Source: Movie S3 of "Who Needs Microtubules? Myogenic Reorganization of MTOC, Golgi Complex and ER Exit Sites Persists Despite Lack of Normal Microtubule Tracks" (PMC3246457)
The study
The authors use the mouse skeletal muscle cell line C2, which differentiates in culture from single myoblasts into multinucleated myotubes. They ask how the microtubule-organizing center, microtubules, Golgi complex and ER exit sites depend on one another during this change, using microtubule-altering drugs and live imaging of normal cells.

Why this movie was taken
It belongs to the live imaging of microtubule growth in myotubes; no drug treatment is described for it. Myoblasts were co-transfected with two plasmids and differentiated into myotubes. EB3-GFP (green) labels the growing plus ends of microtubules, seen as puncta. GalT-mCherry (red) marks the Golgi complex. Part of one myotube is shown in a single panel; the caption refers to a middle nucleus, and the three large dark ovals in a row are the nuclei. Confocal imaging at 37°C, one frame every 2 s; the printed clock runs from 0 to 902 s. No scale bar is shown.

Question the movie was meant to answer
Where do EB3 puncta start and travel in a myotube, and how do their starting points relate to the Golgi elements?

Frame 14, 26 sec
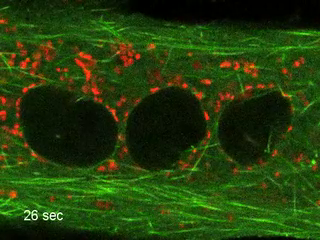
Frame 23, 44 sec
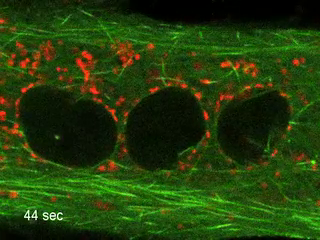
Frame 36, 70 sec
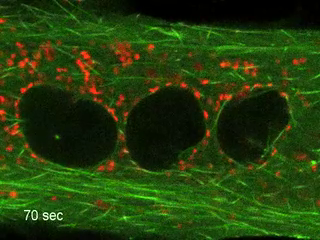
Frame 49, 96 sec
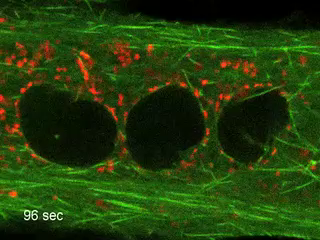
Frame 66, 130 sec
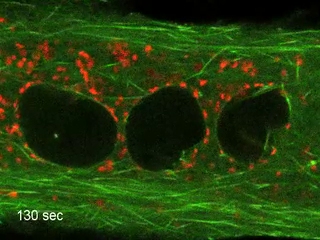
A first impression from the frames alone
One rim Golgi element on the middle nucleus is repeatedly EB3-positive and may be a reused launch site. Seen: EB3 overlaps or touches this element far more often than most neighbouring rim elements, including around 128-192, 308-364, 412-468 and 514-618 s. Short streaks fan from it at about 412-438 s. Oblique streaks run from it toward the same lateral band at about 592 and 694 s, close to the path of the 96-102 s streak, though that one also continued along the rim from below. Inference: nucleation capacity may differ among rim Golgi elements, with a few hot spots instead of uniform activity. The notes stress the notch and crest and do not single out this element.

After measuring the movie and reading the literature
Lingering EB3 patch beside one nuclear Golgi spot
In one muscle cell, one of 29 Golgi spots measured around three nuclei carried the microtubule-tip marker EB3 in about a third of frames, and three microtubules grew out from it along a similar path, but three others grew in, and it was not shown to launch more microtubules than the rest of the nuclear surface.

The middle nucleus carries a Golgi element on its upper right shoulder. The first reader saw EB3 there more often than at most neighbours and suggested a reused launch site. The first half holds for this one element; the launch-site reading is only partly supported.

What speaks against it comes first. Of eight streak events examined there, three leave, three arrive and two, including the 'fan' at 412-438 s, are ambiguous. At the paper's mean rate, spread evenly round the rim, about 2.4 launches would be expected from an arc this size, so three or more has probability 0.44. That test is weak, because a lower rate in this cell would make three unusual. An automatic test found no outward excess. Golgi elements on the crest of the same nucleus also carry repeated streaks. A full blinded launch count was not obtained.

The occupancy is real. The element is EB3-positive in 35% of frames, second of 29 rim elements on three nuclei in one cell; the median is 8%, and its flanking neighbours score 6% and 0%. This survives a correction for dimming, and chance alone rarely makes the best of 29 so high (P 0.00015-0.007, depending on the block length assumed). Occupancy is 50, 62, 27 and 1% across the four quarters. Equally red neighbours are EB3-poor, so bleed-through is unlikely.

Much of the signal is a stationary patch rather than passing comets, lasting with gaps for about ten minutes. For the first four minutes it lies about 0.8-1.2 um outside the Golgi centre and afterwards mostly overlaps it. Three clear departures, at about 84, 576 and 676 s, run up-left on similar paths. In the first, the streak's outer part lights before the rim below, which favours a start at the shoulder.

The best reading is a lasting microtubule junction beside one Golgi element, with a reused exit path and traffic both ways. The patch and the streaks are seen; the guiding bundle and any nucleating machinery are untested. A centrosomal stain and a tubulin label are needed. No other movie has a Golgi label, so repetition cannot be tested.

The source paper already reports that this nucleus's 12 o'clock sector is especially active, that some spots launch repeatedly, that Golgi elements are occasional sources, and that repeated trajectories suggest stationary bundles. Figure 10 shows two other starts from this movie, and Figure 7 shows pericentrin as a shell. Later work describes static Golgi elements launching comets repeatedly in adult fibres. What is new is small: one measured patch at one element.

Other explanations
1. True nucleation hot spot at or beside the element (centrosomal remnant or local pericentrin/AKAP450): about 0.2. For: occupancy above a max-corrected null, three departures. Against: 3 arrivals match 3 departures; launches fit uniform activity; crest elements also carry repeated streaks; patch offset from the Golgi early on; pericentrin is a continuous shell in differentiated cells in Fig 7, which does not predict one special element. 
2. Dead end or capture site, or end-on microtubules out of plane: about 0.2. For: bright signal in f143-182 follows an arrival. Against: three departures start there. 
3. Artefact (bleed-through, compression, static aggregate): about 0.05. Against: equally red neighbours are EB3-poor; signal changes in place and emits moving streaks. Compression does blur timing.

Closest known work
Nearest: PMC3246457 (opened, source). Same movie; already states an active 12 o'clock sector, repeatedly active cytosolic spots, occasional Golgi starts and repeated trajectories. Left as new: only the measured, lasting EB3 patch at this one element and the mixed in/out traffic there. 
PMC6759837 (opened, passages): static Golgi elements in adult muscle fibres act as MTOCs and repeatedly launch EB3 comets along stable tracks; mentions Golgi hot spots. Differs: fibre cortex, not C2 nuclear rim. The primary report it cites (Oddoux et al. 2013) was not found by search and not opened. 
PMC4639703 (opened, passages): nucleation hot spots within a Golgi stack after nocodazole washout. 
PMC5640514 (opened, passages): AKAP450 is required for nucleation at the myotube envelope; no element-by-element activity seen in the passages.

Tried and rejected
Automatic outward/inward detection along rays from the rim found no outward excess (middle nucleus 103 out v 129 in at threshold 10; 34 v 34 at 14); it cannot separate launches from arrivals or focus changes and was not used for counts. Direction instead rests on hand-chosen kymographs read by eye, not blind. Comparators: a short outward streak at the 23-degree element (f103), a leftward run from near the 68-degree element (f352-372), and no clear launch in the f335 path. Crest montage shows repeated streaks there, not counted by direction. Whole-cell persistence maps were dominated by the printed clock and a right-edge bright spot and did not pick out this element.

